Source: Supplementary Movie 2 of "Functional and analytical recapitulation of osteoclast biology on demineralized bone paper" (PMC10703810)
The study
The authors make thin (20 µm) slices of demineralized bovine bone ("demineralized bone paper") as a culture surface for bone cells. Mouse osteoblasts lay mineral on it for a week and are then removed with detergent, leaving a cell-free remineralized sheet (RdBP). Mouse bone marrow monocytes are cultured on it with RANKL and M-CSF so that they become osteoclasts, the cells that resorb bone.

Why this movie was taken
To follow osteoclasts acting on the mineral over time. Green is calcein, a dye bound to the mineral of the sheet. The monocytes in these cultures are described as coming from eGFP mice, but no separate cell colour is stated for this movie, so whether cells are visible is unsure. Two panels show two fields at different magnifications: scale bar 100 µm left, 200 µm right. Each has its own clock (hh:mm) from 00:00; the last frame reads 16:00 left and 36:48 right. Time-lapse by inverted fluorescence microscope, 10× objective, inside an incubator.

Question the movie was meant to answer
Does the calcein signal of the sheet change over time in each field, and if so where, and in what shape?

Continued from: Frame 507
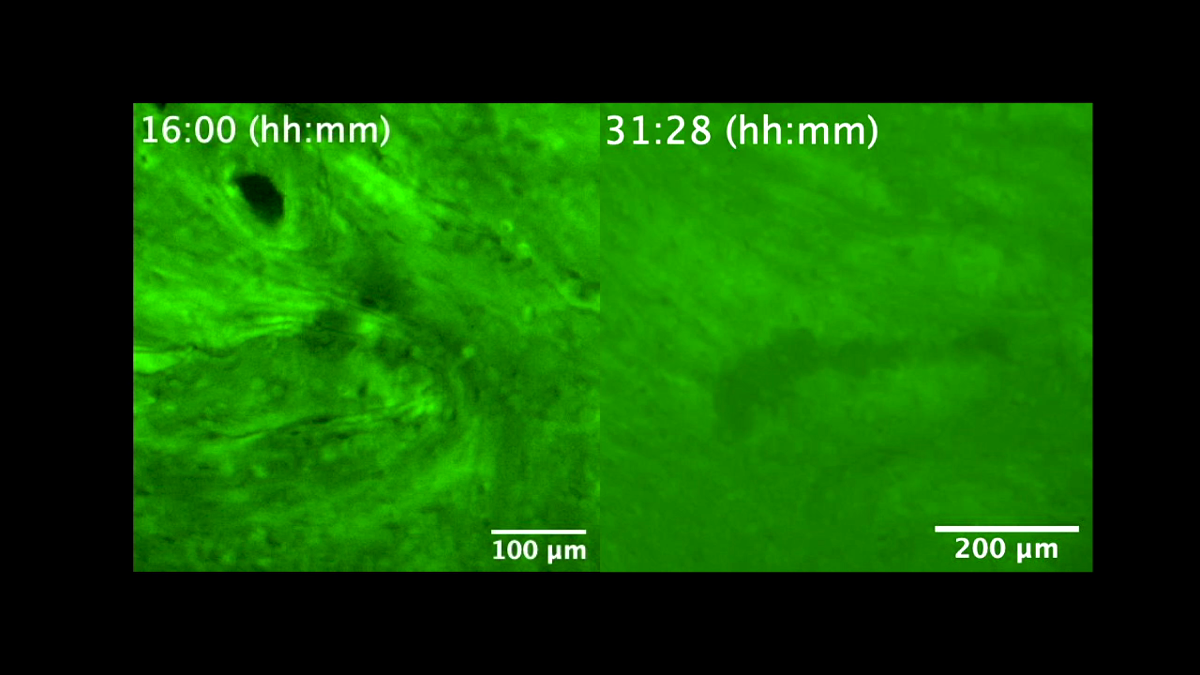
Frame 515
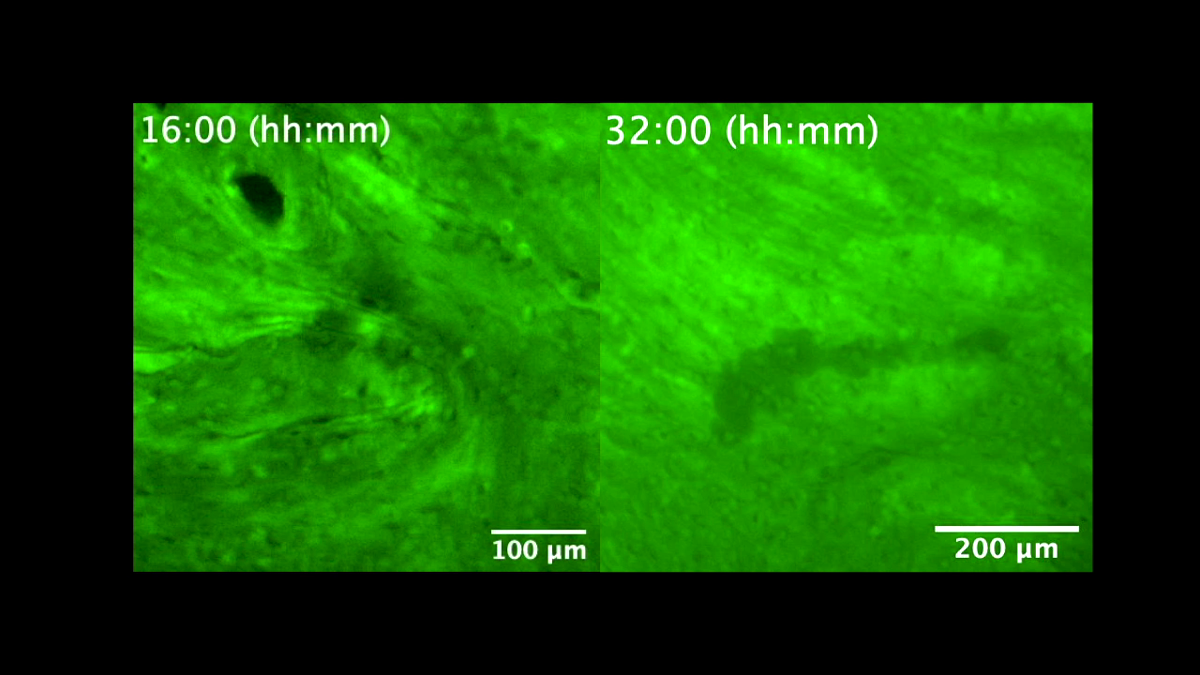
The osteoclast at the leading end of the wider-field track has hardly advanced, only a few micrometres at the tip since 30:56, but its resorption trail comes through intact. Calcein recovers across the whole sheet in one step and the fine streaks sharpen, confirming that the dimming at 31:28 was optical. Mineral cannot be redeposited that fast, yet the bent track returns with the same outer edge and length, as lasting loss should.

This is the sharp time point I wanted. The inner side of the bend is again mottled with small bright spots, while the outer band and tip, roughly 50 µm wide, stay more evenly dark. The spots largely match those of 30:56 but only loosely those of 29:20, whereas the streaks of untouched mineral keep the same pattern throughout. Fixed residual mineral coming in and out of focus would recur in place, so some spots may be small cells moving over the pit floor; the movie cannot settle it. The darker outer band and tip probably mark deeper dissolution, perhaps where the cell's sealed zone now sits, though no cell outline shows it.

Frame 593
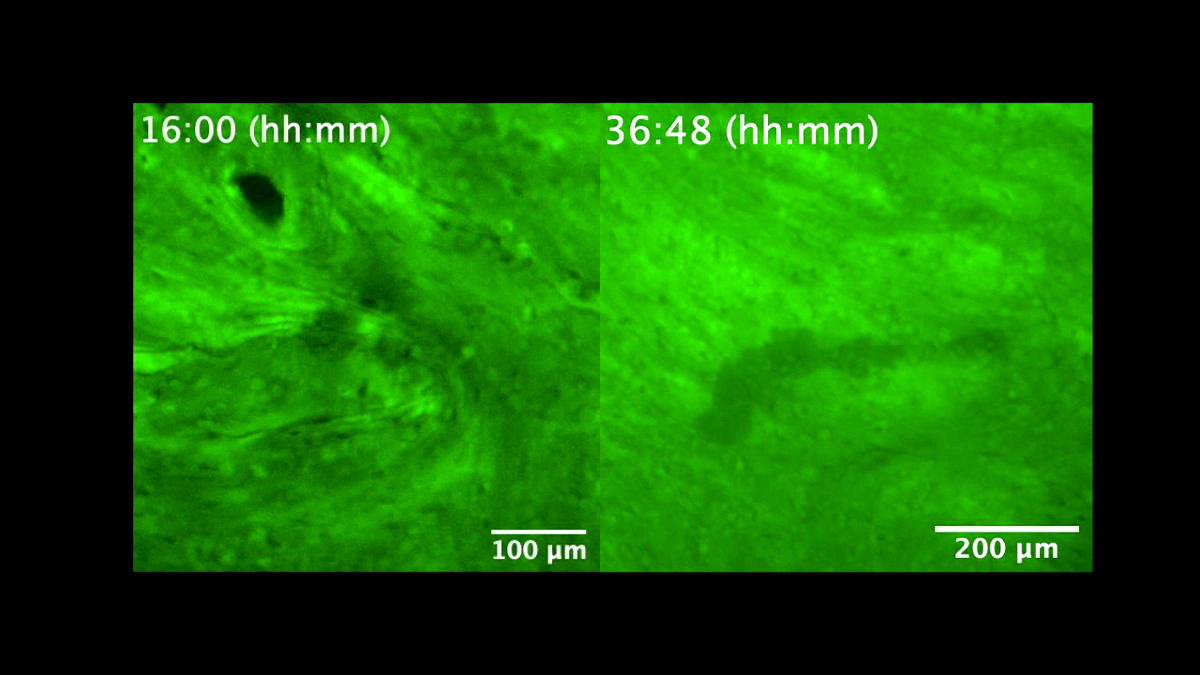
The osteoclast at the leading end of the wider-field track has probably steered outward again and dissolved fresh mineral. After hours of near standstill, the calcein-poor tip pushes about 20 µm into previously bright mineral on the outer side of the bend, mostly between 33:04 and 34:08. It then stops advancing and stays a rounded, evenly dark lobe to 36:48. A short burst followed by a halt fits a sealed, acidified zone relocating and then working where it sits; a second osteoclast could do the same. The inward hook did not continue, so my idea of a steadily tightening turn was wrong.

The older loss stays in place and does not clearly widen, but it has paled. The first pit, about 45% dimmer than nearby mineral in the early hours, is now about 30% dimmer, and the inner side of the bend has brightened slightly. Other dark features of the sheet kept their contrast, so focus does not explain all of it. Acid quenching or shading ending when a cell leaves, or free calcein rebinding, are guesses. Across the movie, calcein is lost as a bent trail now roughly 450 µm end to end here, but as a local pit cluster in the other field. That suggests mobile and more stationary resorption, although no osteoclast was identified directly.

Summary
Osteoclasts probably removed mineral from both fields, though none was identified directly. From other work, an osteoclast seals itself to bone and acidifies the space beneath, which here would release bound calcein. At 00:00 the sheet was largely continuous, apart from a presumed vascular canal and, in the wider field, a straight band about 200 µm long that was already slightly dim.

In the higher-magnification field, a calcein-poor patch opened by 01:36 and deepened. A second rounded pit severed a bright lamella between about 03:44 and 04:48, and further patches opened beside and above the severed tip, from about 08:30 to 14:00. By 16:00 these formed a local cluster.

In the wider field, a faint patch seen within the first hour became a definite pit. Dim patches beside it spanned nearly 200 µm by 06:56, along the already dim band, and joined into a track of about 300 µm by 14:56. The leading end advanced near 16 µm per hour until then, later near 10 µm per hour. It turned around 20–25 h, nearly stalled from about 29:20, moved another 20 µm between 33:04 and 34:08, and ended as a bent trail of roughly 450 µm. The loss behind it stayed in place, as expected of dissolved mineral, although it paled.

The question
Yes, in both fields calcein falls locally and lastingly. In the higher-magnification field, rounded patches gather around the tip of one lamella (compare 00:00, 06:56 and 16:00). In the wider field, the loss lengthens from one pit into a trench-like track, straight at 16:32 and bent by 29:20 and 36:48.

The movie answers clearly where calcein is lost and in what shape, but only partly why. Growth in one direction beside mineral that does not dim, and if anything brightens, rules out uniform bleaching or focus drift as the main cause. Without a visible cell outline or a cell-free control, resorption by osteoclasts remains an inference, and small changes in pit darkness are confounded by focus.

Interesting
First, the track runs straight along the already dim band until about 12:48, then turns across the sheet's oblique streaks after 20:16, curls briefly inward by 28:16 and steers outward from 33:04. On similar sheets trenches tend to follow collagen fibres (PMC11235081). That one osteoclast is guided first and then steers independently of the grain is a moderate-confidence guess. Imaging labelled actin and nuclei alongside calcein would separate one cell from several, and repeating it on sheets of different grain would test guidance. Its pace is several times the 2.2 µm per hour reported for human trenches on bone slices (PMC5482982), perhaps because this mineral layer is thin.

Second, in the higher-magnification field the rounded pits appear one after another, hours apart, and most stop growing once formed. That resembles the alternating resorption and migration that leaves pit clusters in other work (PMC5482982). The sequence is clear; that one cell made them all is uncertain, and a cell label would test it.

Third, the first pit pales slowly, from about 45% to 30% dimmer than nearby mineral, while other dark features keep their contrast. Acid quenching or shading ending when a cell leaves, or calcein rebinding, could explain this. Confidence is low; a pH-insensitive mineral label and depth profiles would separate them.

Fourth, a bright body about 20 µm wide travels roughly 170 µm in under four hours before 11:44 without leaving mineral loss. It may be a monocyte or other non-resorbing cell. Its movement is clear, its identity uncertain; a separate cell label and osteoclast markers would test this.

